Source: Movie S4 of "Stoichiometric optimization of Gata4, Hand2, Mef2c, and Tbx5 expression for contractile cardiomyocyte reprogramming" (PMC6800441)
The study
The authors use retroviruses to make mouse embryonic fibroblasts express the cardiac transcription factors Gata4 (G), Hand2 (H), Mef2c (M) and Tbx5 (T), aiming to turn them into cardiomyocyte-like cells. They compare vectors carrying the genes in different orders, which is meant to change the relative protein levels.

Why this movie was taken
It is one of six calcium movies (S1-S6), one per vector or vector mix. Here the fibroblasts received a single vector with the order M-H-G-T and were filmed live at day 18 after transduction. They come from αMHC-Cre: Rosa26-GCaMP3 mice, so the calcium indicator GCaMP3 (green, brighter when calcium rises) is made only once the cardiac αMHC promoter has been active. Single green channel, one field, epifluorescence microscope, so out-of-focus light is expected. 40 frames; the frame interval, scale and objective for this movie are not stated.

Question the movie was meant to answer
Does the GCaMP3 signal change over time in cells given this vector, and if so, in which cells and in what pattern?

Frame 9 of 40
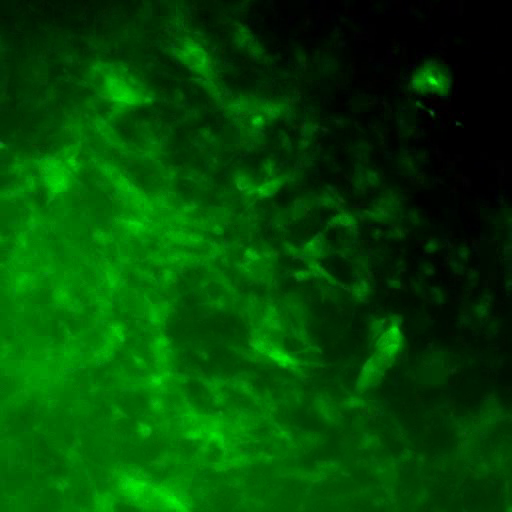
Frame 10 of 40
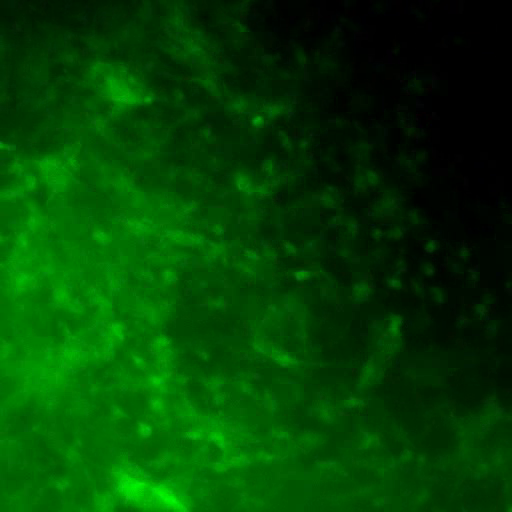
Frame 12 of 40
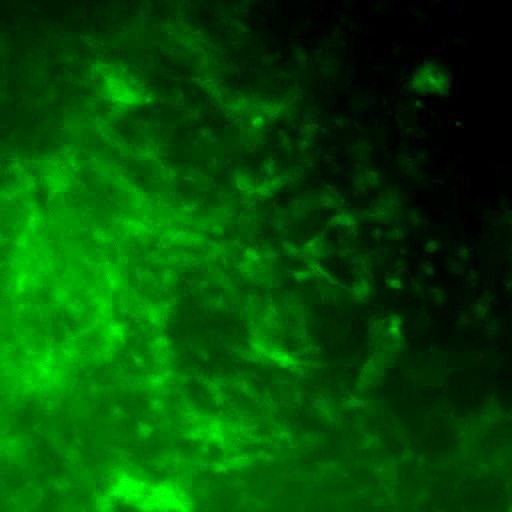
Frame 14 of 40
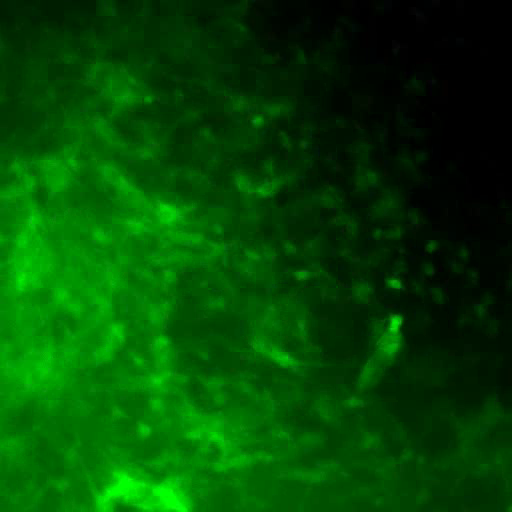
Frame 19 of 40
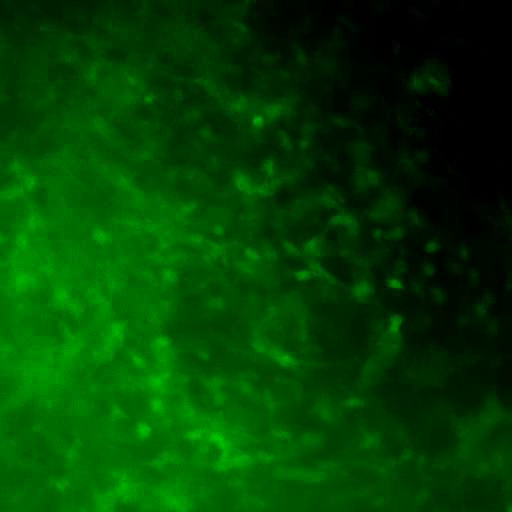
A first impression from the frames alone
An edge process flashes just before three of the broad mat rises. A short thin process at the field's edge, not followed in the notes, is visible at 9-10, is brightest alone at 22 and again at 33, with a faint remnant at 34. The mat is low at 22 and 33 and rises broadly at 23 and 34; the 9-10 flash precedes the staged rise at 11-13. The process could belong to a leading pacemaker mostly outside the field, or simply be a slow independent cell whose timing coincides. It does not precede the rises at 6 or 31, and three events chosen afterwards are weak evidence.

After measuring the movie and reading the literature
Edge cell flashes; no proven lead over mat
A thin cell process at the edge of the picture really does flash three times shortly before the large cell mat brightens, but the mat brightens so often that flashes at other quiet moments would be followed by a rise about as well, so a driving role is not shown.

Seen: at the left border, just above the bright mat, a thin process lights up at frames 9-10, 22 and 33, with a remnant at 34. It stands 5 to 18 baseline standard deviations above rest and is dark in the other 35 frames. The field does not drift. It is most simply calcium in a cell lying mostly outside the picture (inference). The mat rises afterwards in 3 of 3 cases: gradually over 11-13, and in one step at 23 and 34.

Untested: whether this cell drives the mat. That needs faster imaging, the whole cell in view and silencing of the cell, none of which the movie offers. What can be tested is whether the timing beats chance.

The mat jumps by more than 15 grey levels seven times in 40 frames, and the process precedes only 3 of 7. All three flashes began in low-mat frames, where the next change is expected to be upward: 12 of 18 such frames are followed within three frames by a high one, so 3 of 3 has p = 0.27. The next-frame gain against other low frames has p = 0.26. A round cell across the field does as well on the three-frame measure. The same low-frame test detects 77% of synthetic one-frame leaders of three jumps, so a weaker or slower leader could be missed.

Some results point the other way. Ignoring mat level, p is 0.049 for onsets and 0.014 for last-bright frames 10, 22, 33; the latter is 0.094 among low frames. The cell ranks first of 14 sparse flashers for next-frame gain. None of this corrects for choosing the cell by its timing. At 32-33 the mat gain, as a share of local range, is largest beside the process; at 10-11 and 33-34 it is larger farther away. There is no consistent origin.

Border cells flash in 5 of 5 other calcium movies, and 0 of 15 such sites lead their field at p<0.05, but those fields have weak common signals, so this says little.

The source counts flashing GCaMP3 cells (Fig 3C) without timing or imaging settings in what I read. The nearest paper, PMC3935923, uses flashing reprogrammed cells as its readout and mentions groups beating together. Unsynchronised single-cell oscillations are described in the embryonic heart (PMC5059139).

My conclusion, an inference at about 75% for this one cell, is separate flashing with coincident timing. An occasional off-field pacemaker remains possible at about 10%.

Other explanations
1. Occasional leader, or one of several competing pacemaker sites (about 13%). For: 3 of 3 followed, first of 14 flashers, p below 0.05 in unconditioned tests; cultured heart-cell sheets can have several initiation sites (PMC4452796). Against: conditioned p = 0.09-0.41, 4 of 7 jumps missed, delay of 1 to 4 frames to the peak, no consistent origin.
2. Process responds to an early weak phase of the mat (about 8%). For: mat already slightly up at 22 and 33, nearest the process at 33. Against: mat falling at 9-10; process silent at 4 of 7 jumps.
3. Artefact: drift, codec or moving debris (about 4%). For: block-shaped right end. Against: same place three times, no drift, z up to 17.7.
Spill-over light from the mat is excluded as the source: the flashes are local and peak when the mat is low.

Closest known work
PMC3935923 (opened at passages), nearest: fibroblasts reprogrammed with Hand2/Nkx2.5/Gata4/Mef2c/Tbx5 and a troponin T-GCaMP5 reporter; flashing cells are the readout and a movie legend reports groups beating synchronously at day 18. Same kind of cell and signal. What is left as new here is only the order of one edge cell and the mat in 3 events, which is not established.
PMC6800441 (source, opened): counts flashing cells, no timing.
PMC4579788 (opened at passages): spontaneous calcium transients in beating reprogrammed cells; no leader in the passages read.
PMC5059139 (opened at passages): unsynchronised single-cell calcium oscillations in the mouse cardiac crescent before beating; the authors speculate that a pacemaker cell may entrain neighbours. Similar pattern, different tissue.
PMC4452796 (opened at passages): neonatal rat heart-cell sheets with mean 1.3-2.8 activation sites mapped with fluo-4; shows the kind of mapping this movie cannot give.

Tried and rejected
Lagged correlation: r = +0.26 at lag +1 and at +3, +0.22 at -2 (near-mat +0.35 at +3); no clean lead. Rigid shift of the onsets: 2 of 15 shifts do as well, the real one included. Other mat regions: p = 0.07-0.17, conditioned 0.22-0.48. Last-bright timing 10, 22, 33: p = 0.014, conditioned 0.094; it favours a lead, but onset is the proper time for a trigger. Counting frame 34 as the last bright frame removes the effect (p = 0.44). My earlier statement that the gain near the process is never larger than farther away was too strong: after dividing by local range it is mixed.

